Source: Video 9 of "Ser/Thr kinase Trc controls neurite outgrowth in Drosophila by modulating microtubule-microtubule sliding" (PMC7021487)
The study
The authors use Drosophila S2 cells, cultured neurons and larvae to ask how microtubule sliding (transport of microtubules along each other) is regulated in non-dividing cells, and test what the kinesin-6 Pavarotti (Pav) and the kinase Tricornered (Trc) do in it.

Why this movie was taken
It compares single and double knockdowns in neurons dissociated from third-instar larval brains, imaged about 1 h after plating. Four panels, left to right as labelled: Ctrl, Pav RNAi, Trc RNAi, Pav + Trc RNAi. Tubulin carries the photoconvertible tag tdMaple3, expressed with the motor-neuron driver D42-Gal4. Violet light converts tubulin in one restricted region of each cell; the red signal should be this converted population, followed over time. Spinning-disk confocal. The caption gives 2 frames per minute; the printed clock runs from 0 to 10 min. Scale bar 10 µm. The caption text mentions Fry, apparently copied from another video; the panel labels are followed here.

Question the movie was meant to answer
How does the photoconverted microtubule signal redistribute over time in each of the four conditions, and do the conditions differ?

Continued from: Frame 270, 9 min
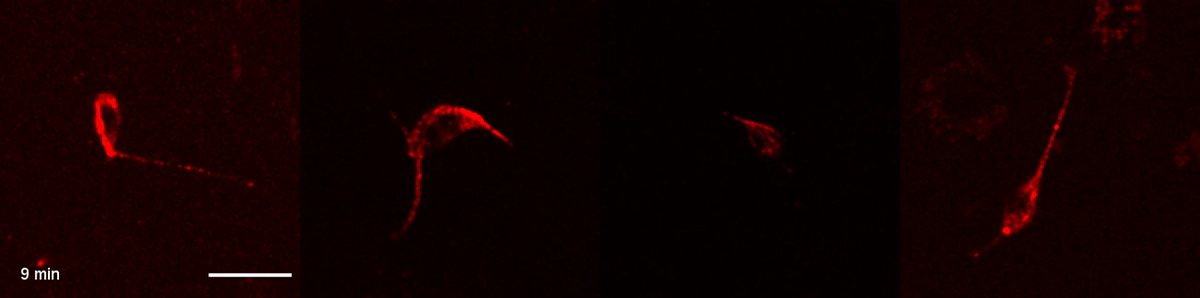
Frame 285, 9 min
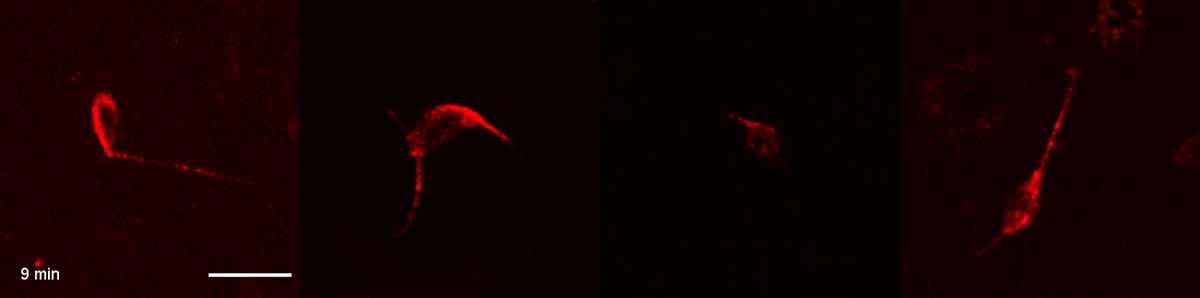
The neurons again change which stretches of marked microtubules are visible without lengthening. In the control neurite, streaks about 8, 9 and 10.5 µm from the base stay put, while one near 5-6 µm fades and signal strengthens close to the soma and near 12-13 µm. Some polymers may shift at either end, but fixed streaks between the changing stretches argue against the whole array sliding together. The terminal spot, still present half a minute ago, nearly disappears, more likely defocus than retraction.

The double-knockdown neuron loses its pole cluster and the terminal spot on its opposite process, so my suggestion that a cluster moved to the pole is not supported. Streaks now run along the soma into the main process, perhaps cortical bundles entering the section.

The Trc RNAi soma becomes a ring around a dark centre, probably the nucleus, reversing the earlier filling. The Pav RNAi neuron brightens mid-shaft in its second neurite and its thin process reappears, but its tips and main bundle hold position.

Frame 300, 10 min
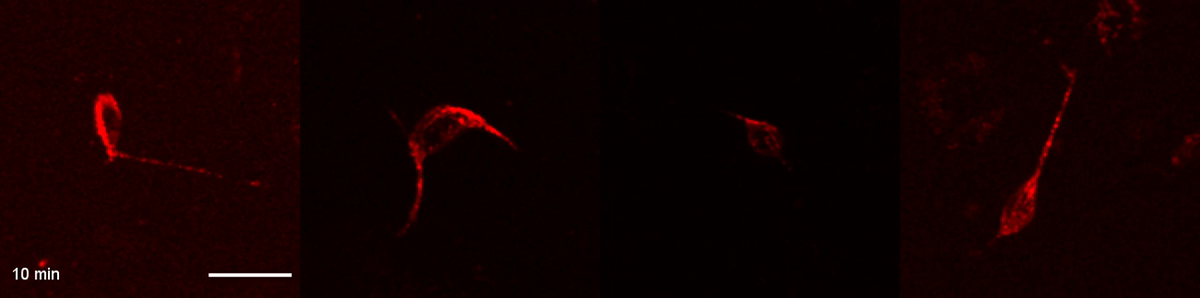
The neurons reach 10 min with marked microtubules still rearranging inside existing processes. The Pav RNAi neuron smooths and brightens its second neurite without lengthening it, to about seven times the mark it had at the start. The gain has built up over the movie while its main bundle lost some intensity, so marked tubulin has passed into this neurite, as sliding polymer, as reincorporated dimers, or both.

The control neurite regains a compact terminal spot about 18 µm from its base, so its recent dimming was probably defocus or flexing rather than retraction. A dark gap separates that spot from mid-shaft streaks that hold their places, which argues against a whole array sliding together.

The double-knockdown soma fills with a fine mesh over its dark centre as the opposite process nearly disappears, as expected if the section now cuts closer to the cortex. A bead on the main process stays put while the soma sits roughly 0.6 µm further from it, so the cell body probably shifted slightly. The tip forks or hooks, perhaps microtubules splaying in a growth cone.

The Trc RNAi neuron's far process dims but keeps its reach. These single cells, with different starting patterns, do not establish a difference between conditions.

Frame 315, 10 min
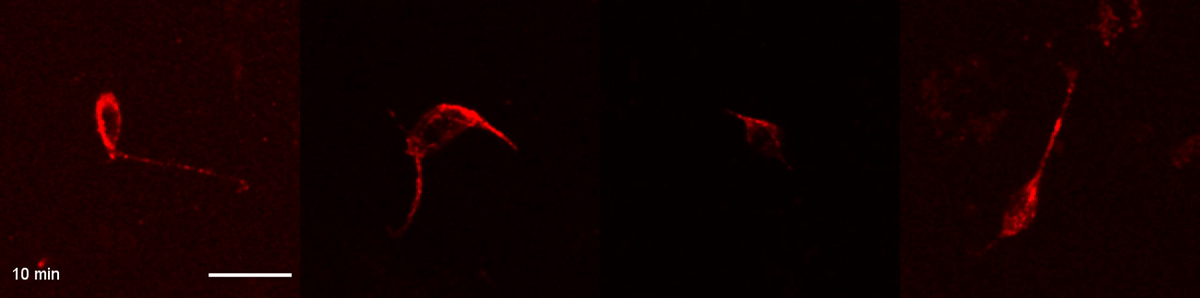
The neurons still rearrange marked microtubules within processes of roughly fixed reach. The double-knockdown neuron again concentrates signal in a compact mid-shaft streak about 6.5 µm from the soma, as a bead near 4 µm and the shaft beyond it dim. Polymer sliding outward to meet existing beads is possible. However, signal near 6 µm has been present in every image since 7.5 min, so this is probably the same stationary bundle standing out more clearly. The opposite process reappears about 1.5 µm further out; similar gains have reversed.

The control neurite fills its distal gap while its end turns into a small hook about 1.4 µm nearer the soma, consistent with the tip flexing or buckling rather than polymer pushing outward.

The Pav RNAi neuron brightens its anchored main bundle to an unmoved tip as the second neurite's hooked end fades, but that neurite keeps nearly seven times its starting mark. The Trc RNAi soma loses its mesh while both processes hold their reach. At 10 min mark has accumulated most strongly in the Pav RNAi second neurite and the double-knockdown main process, but in one cell each.

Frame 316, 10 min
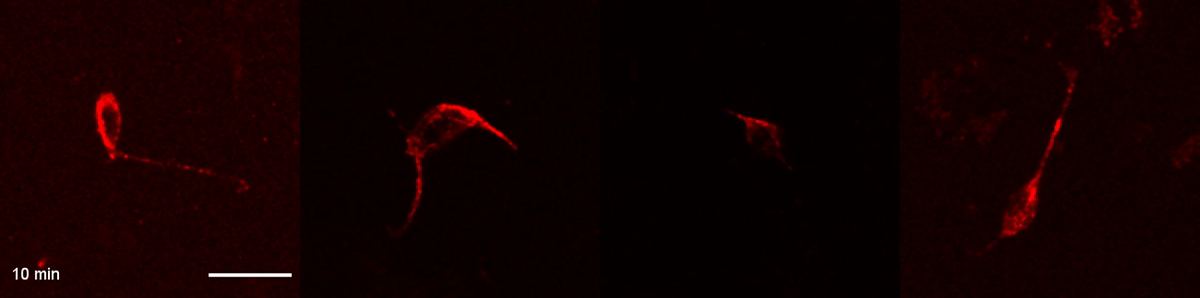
The four neurons show no measurable change here. Every streak, bead and neurite tip matches the previous frame, including the control's hooked tip, the Pav RNAi neuron's anchored main bundle and the double-knockdown neuron's mid-shaft streak. Even the background grain looks the same, whereas these cells flickered at every earlier half-minute step, so this is the last image held on screen. It should not be read as microtubules coming to rest, nor as confirmation that the streak or hook persists.

The movie therefore ends with half-minute flicker superimposed on slower net changes. The Pav RNAi second neurite gained mark throughout while its main bundle weakened, the double-knockdown main process gained mark while its soma lost some, and the Trc RNAi neuron lost most of its originally marked segment. The control neurite's gain came within 2.5 min and then largely faded, while its end retracted and re-extended. Sliding by short polymers remains possible, but was not separated from tilting, refocusing or tubulin exchange. With one cell per condition and different starting patterns, whether Pav or Trc loss increases sliding would need measurements across many cells.

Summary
In young fly neurons, other work shows that kinesin-1 slides antiparallel microtubules and helps drive neurite outgrowth (PMC4739764). Pavarotti is proposed to brake this sliding (PMC4838857), and Trc may regulate the brake. Here, converted tubulin marks microtubules but also free dimers, which diffuse and re-enter polymer.

At 0 min the control and double-knockdown neurons hold most of the mark in the soma, the Pav RNAi neuron in fanned bundles, and the Trc RNAi neuron most intensely in one neurite segment. Half-minute flicker overlies slower changes. The Pav RNAi second neurite gains mark through the movie, about 2.5-fold by 1 min, 5-fold by 5 min and 7-fold by 10 min, while the anchored main bundle loses at least a sixth of its signal. The double-knockdown main process gains about fourfold as its soma loses over a quarter. The control neurite gains about 2.5-fold by 2.5 min, then falls back to about 1.5-fold; its end retracts from 17 to 13 µm between 2 and 3.5 min and re-extends to 19 µm by 7.5 min. The Trc RNAi segment is bright at 3 min, much weaker by 5.5 min and almost gone at 8 min, as the opposite process becomes more visible.

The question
The movie answers this for redistribution in these cells, not for differences between conditions. Measured from the start, marked tubulin accumulates most, and most persistently, in the Pav RNAi second neurite and the double-knockdown main process; the control's gain is smaller and fades. The first image may be slightly out of focus: measured from 0.5 min the gains are about 4-, 2.5- and 1.2-fold. The Trc RNAi neuron instead loses mark from its original segment (0, 5 and 8 min), with tilting as an alternative. In two companion movies of the study, neither control neuron gains mark outside its soma in 10 min, whereas a Trc RNAi neuron gains about 3.5-fold. These directions fit a brake being released, but could also reflect dimer diffusion and exchange or refocusing. No single streak could be followed outward. With one cell per condition here and unequal starting patterns, neither increased sliding nor an interaction between Pav and Trc can be concluded.

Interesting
1. The Pav RNAi neuron gains mark in one neurite while its bundle at the other neurite base weakens but stays anchored. Marked tubulin may cross the soma. Confidence is fairly high for the accumulation, low for sliding as its cause. Faster imaging of sparsely marked microtubules, with and without kinesin-1, would separate polymer transport from dimer exchange.

2. The double-knockdown neuron builds up a streak about 6 µm along its main process that is present in every image from 7.5 to 10 min. A stationary bundle or overlap could sit there. Its persistence is clear, its cause uncertain. Volumetric imaging followed by electron microscopy could resolve it.

3. The control neurite's end retracts by about 4 µm, re-extends by over 5 µm and later hooks, while most shaft streaks, near 5, 8 and 11 µm among them, move by less than about half a micrometre. The distal neurite may be extended and shortened independently of an anchored shaft. Confidence is moderate for local tip movement, low for its mechanism. A membrane marker with an EB1 reporter would separate bending from polymerisation, and acute kinesin-1 inhibition would test for motor forces.

